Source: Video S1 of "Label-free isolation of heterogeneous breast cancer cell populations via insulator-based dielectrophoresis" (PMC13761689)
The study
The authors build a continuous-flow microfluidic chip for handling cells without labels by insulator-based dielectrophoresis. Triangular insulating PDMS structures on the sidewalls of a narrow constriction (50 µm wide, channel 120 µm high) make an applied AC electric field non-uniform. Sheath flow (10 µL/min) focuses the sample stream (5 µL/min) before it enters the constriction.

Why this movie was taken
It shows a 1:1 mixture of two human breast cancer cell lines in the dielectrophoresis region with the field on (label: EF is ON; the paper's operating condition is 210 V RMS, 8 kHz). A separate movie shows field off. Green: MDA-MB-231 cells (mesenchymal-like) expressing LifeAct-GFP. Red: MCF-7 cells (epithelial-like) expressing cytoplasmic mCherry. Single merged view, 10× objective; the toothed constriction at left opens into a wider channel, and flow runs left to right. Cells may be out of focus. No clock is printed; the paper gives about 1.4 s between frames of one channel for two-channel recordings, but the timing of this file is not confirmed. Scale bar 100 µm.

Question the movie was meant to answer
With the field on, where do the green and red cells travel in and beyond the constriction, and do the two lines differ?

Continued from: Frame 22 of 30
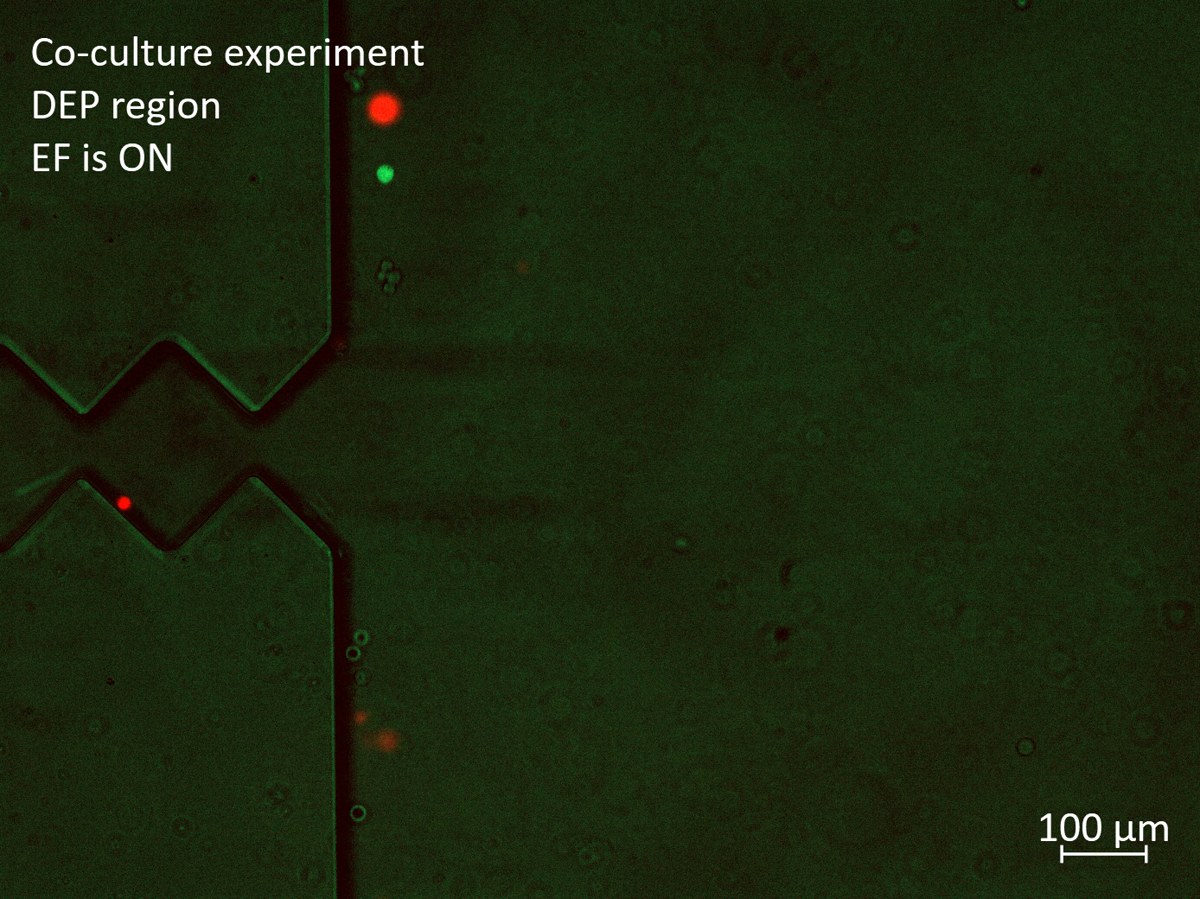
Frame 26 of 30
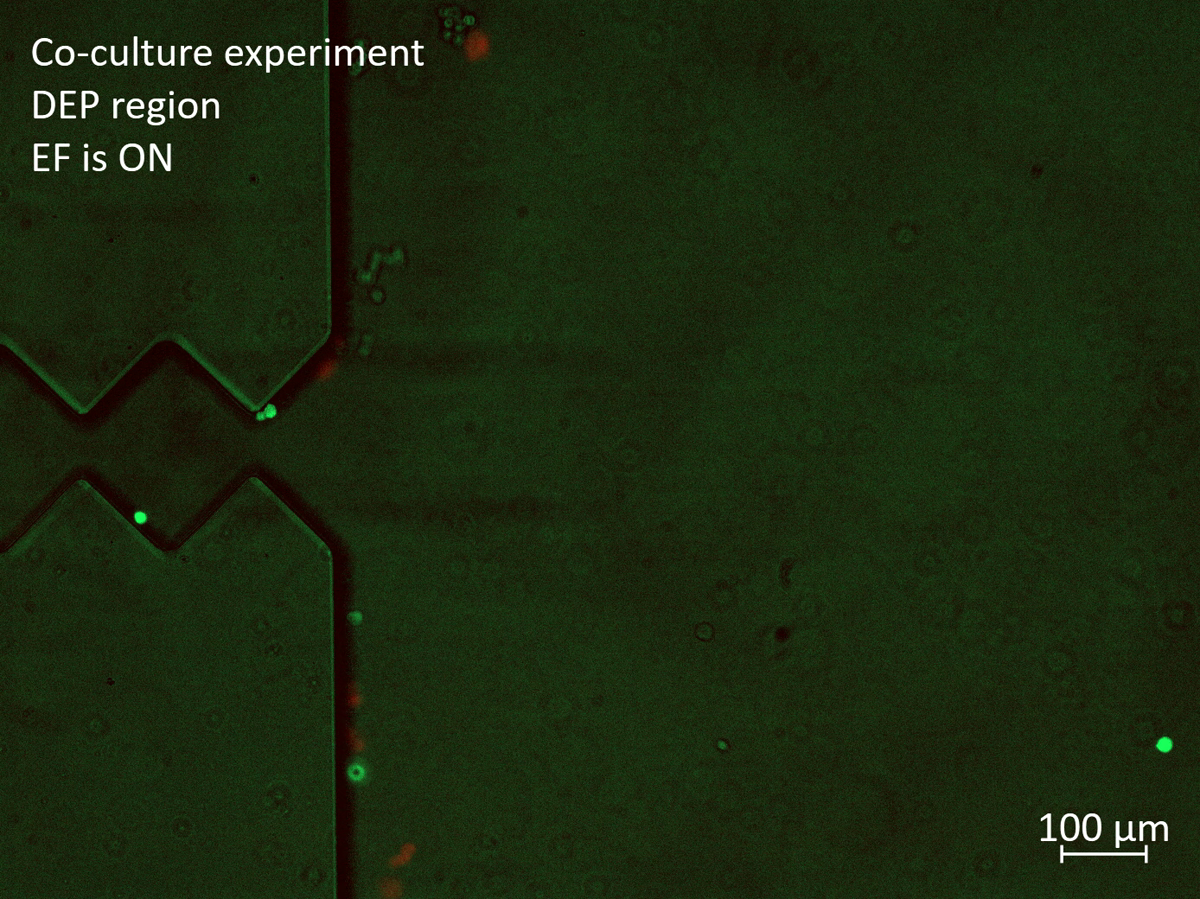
MDA-MB-231 cells are again leaving mostly along the lower wall, with bright singles repeatedly replacing one another there and only one clearly filled cell beside the upper end wall. MCF-7 groups and singles appeared more often on the upper side, but dim MCF-7 cells also line the lower end wall now, so the side difference remains a recurring bias.

In the constriction, a sharp MDA-MB-231 cell sits just past the upstream lower tip, almost where an MCF-7 cell sat before, so both lines use the same wall-side spot. An MDA-MB-231 doublet lies against the last upper tip, a strong-field site earlier occupied by an MCF-7 group. Contact with the tip by both lines fits attraction to strong field better than repulsion from it, with drag strong enough to carry them on.

Weakly bright cells near the upper outlet form a bent chain. In other AC-field work, dipole attraction lines MDA-MB-231 cells up into long chains (PMC4094478), so this could be one. Compact MCF-7 clumps are also present in the matched field-off movie, however, so most grouping probably comes from retained adhesions or incomplete dissociation.

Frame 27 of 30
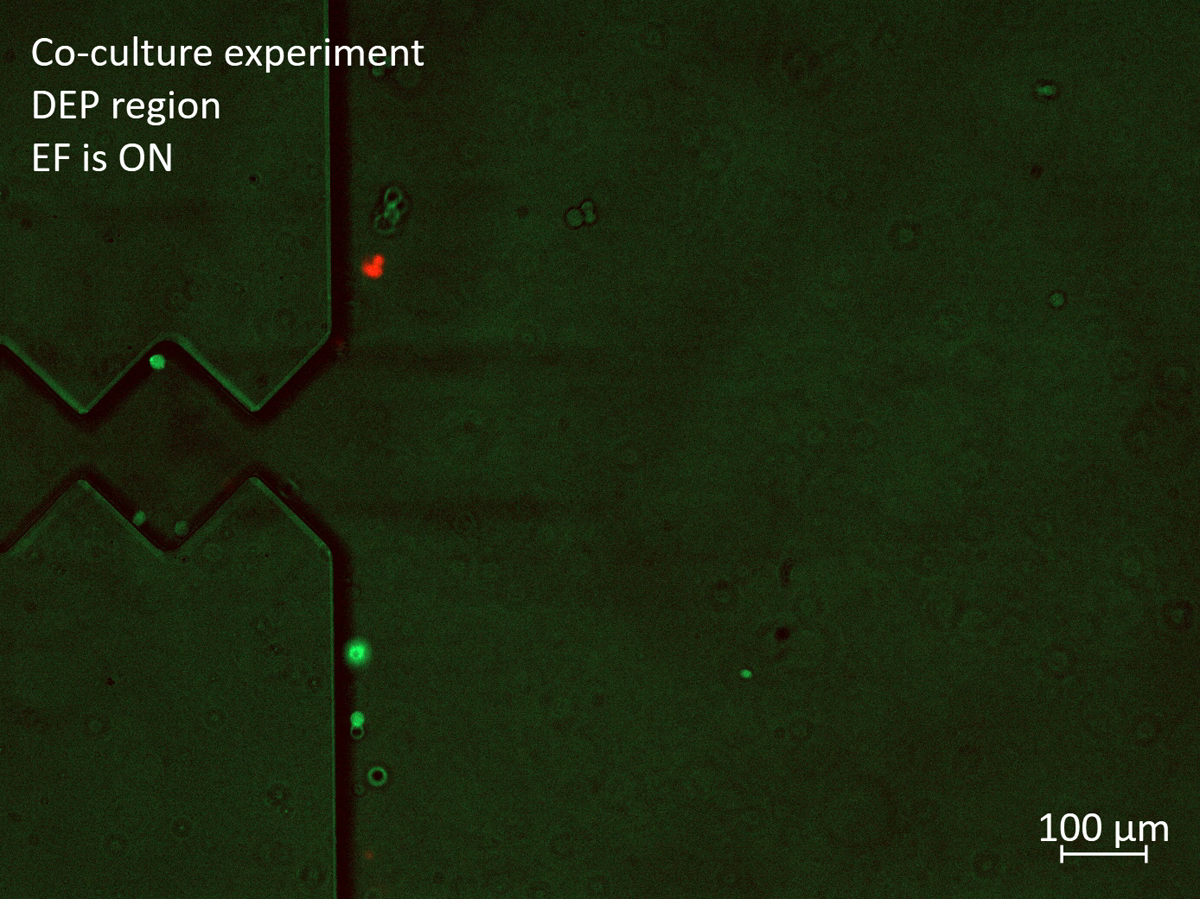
MDA-MB-231 cells are now passing along both walls of the constriction: one bright cell lies against the wall in the upper recess and two dim ones in the lower, with only a faint mCherry haze near the last lower tip. With the field off these recesses held no labelled cell of either line, so the field probably brings cells to the wall and slow flow in the recess then delays them. Repulsion from the tips is a poorer explanation, because the doublet seen at the upper tip was in contact with it. That doublet has gone, so it was not trapped. One dim cell sits almost exactly where the bright one was; it is probably a replacement at the same sheltered spot, though one cell shifting in focus is possible.

Outside, single MDA-MB-231 cells again follow the lower end wall, while a compact MCF-7 clump and two unlabelled clusters travel on the upper side. The side bias may therefore partly reflect aggregation rather than lineage, although clumps have also left on the lower side. The bent chain is gone, so whether it was a pearl chain remains untested.

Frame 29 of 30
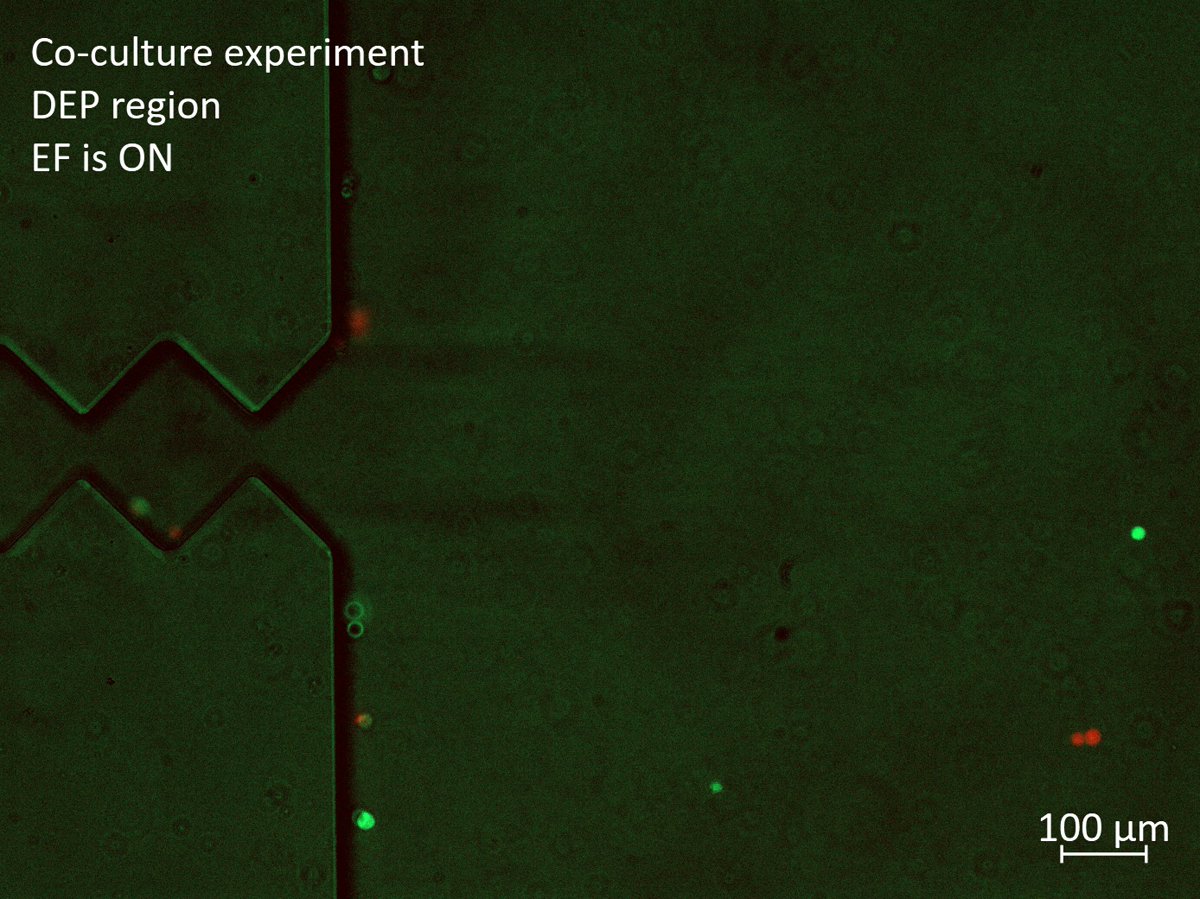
Both lines are passing through the constriction without accumulating. The supply of cells nearly lapsed in frame 28: the three MDA-MB-231 cells had left the recesses, the lower end wall was almost bare and a bright MCF-7 group by the upper end wall was the only clear labelled object. Cells then returned. A dim MDA-MB-231 cell now sits where an earlier one did, with a faint MCF-7 cell deeper in the same pocket, so the lines share this wall-side stop. Because the walls empty as soon as arrivals lapse, cells are delayed there rather than stored.

Beyond the outlet, all clearly filled MDA-MB-231 cells are on the lower side, while MCF-7 cells use both. Far downstream there, an MCF-7 doublet lies about three times farther off the axis than a single MDA-MB-231 cell. That fits stronger deflection of aggregates, but a small LifeAct-GFP object is also well off the axis, and the doublet weakens my link between aggregation and the upper side. On the lower end wall, mCherry is slightly offset from a cell outline, probably one MCF-7 cell whose channels were captured sequentially.

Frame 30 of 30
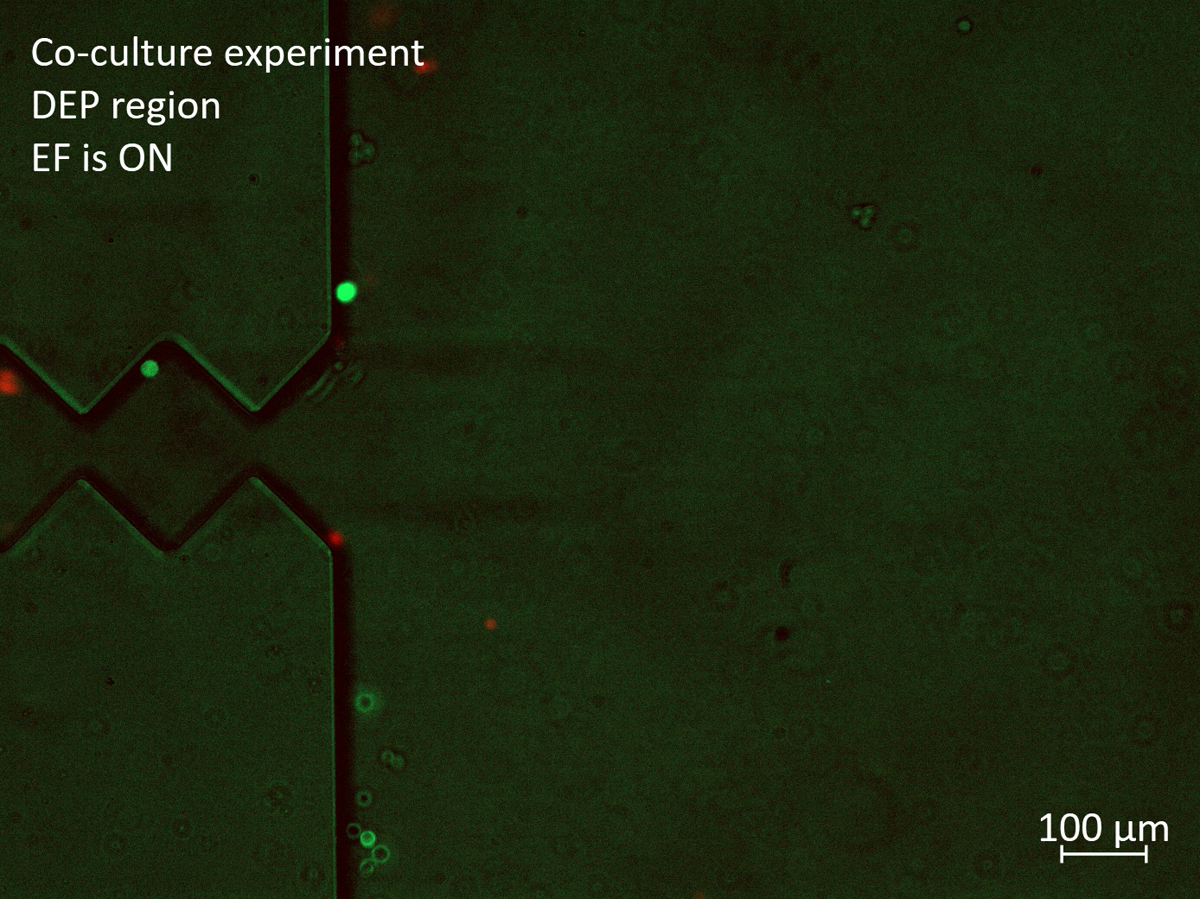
Both lines are again leaving by either wall. Two clearly filled LifeAct-GFP cells are on the upper side, one in the recess past the upstream tip and one just round the outlet corner, while a smaller filled one lies among rings far along the lower end wall, so the MDA-MB-231 lower-side preference is relaxed in this frame rather than reversed. An MCF-7 cell rounds the lower corner and a small single lies farther out on that side, while other MCF-7 cells are in the upper upstream recess and well off the axis above. Lone MCF-7 cells on both sides show again that aggregation is not needed for displacement.

Both cells in the lower recess have gone, so that pocket still gives only brief shelter. A streaked, unlabelled outline follows the wall past the last upper tip, consistent with fast flow feeding the end wall.

Across the movie, about seven in ten MCF-7 and three in four MDA-MB-231 detections were along the constriction walls or end walls; in the matched field-off movie none were. The field therefore moves both lines strongly outward, probably by attraction to the tips, without lastingly trapping either. MDA-MB-231 cells were on the lower side in about 79% of detections and MCF-7 cells in about 48%. Uneven entry probably contributes to that difference, so a force specific to one line is not established.

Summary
Suspended MDA-MB-231 and MCF-7 cells are carried through a constriction where insulating tips concentrate an AC field, and cells of both lines are moved sideways onto the walls. They slide along the toothed sidewalls, through recesses and past tips, round the outlet corners and along the end walls (frames 1, 10, 19, 27). In the matched field-off movie, both lines instead leave as one jet through the open channel, slightly toward the lower side, with none in a recess or along an end wall. The wall route is therefore caused by the field. Contact with tips by both lines (MCF-7 at frame 17, MDA-MB-231 at frame 26) suggests attraction to strong field, although nothing here measures the force. Occupants kept changing and the walls nearly emptied when arrivals lapsed (frame 28), so drag carries cells on and neither line is lastingly trapped. MDA-MB-231 cells favour the lower wall, while MCF-7 cells use both. If the paper's 1.4 s interval applies, the movie lasts about 41 s, but this is unconfirmed and most frames sample new cells.

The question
With the field on, both lines travel mainly along the walls: about 69% of 85 MCF-7 detections and 76% of 75 MDA-MB-231 detections, against none of 125 with the field off. A minority cross the open channel (frames 7, 8, 15). The lines differ partly, in side: 79% of MDA-MB-231 but 48% of MCF-7 detections are on the lower side. The bias relaxes at times (frames 18, 20, 30), and shared routes are common (frames 10, 19, 22), so this is not a clean separation. Entry probably contributes: with the field off, MDA-MB-231 cells lie farther toward the lower side downstream (about 220–260 µm off the axis, against 150–180 µm for MCF-7), so MCF-7 cells nearer the midline could be drawn to either wall. Detections are not independent tracked cells, and dim or fast cells may be missed.

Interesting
1. Attraction at only 8 kHz would mean both lines are above their crossover frequency, which in other work falls with low medium conductivity and with the large, folded membrane of tumour cells (PMC3980488). In the companion blood-cell movie with the field on, labelled cancer cells hug the wall while most smaller blood cells stay in the stream, which argues against bulk electrically driven flow as the cause. I am fairly sure of the field effect, less of its sign. Sweeping frequency and medium conductivity, with weakly polarisable beads as a control, would settle it.

2. Cells of both lines travel as groups: MCF-7 at frames 15 and 17, MDA-MB-231 at frames 10 and 18. MCF-7 clumps are also present with the field off, so many probably predate it, through retained adhesions or incomplete dissociation; field-induced chaining could add to this (possible bent chain, frame 26). Compare group sizes upstream and downstream, field on and off, with and without E-cadherin blocking.

3. The side bias may come from size or lineage. With the field off, larger objects of either line lie nearer the axis, and MCF-7 objects are larger on average, so size could set entry position and thereby the wall reached. My confidence is low, because focus and distance downstream affect apparent size. Tracking single cells of matched size, from entry to exit with a recentred stream, would test it.

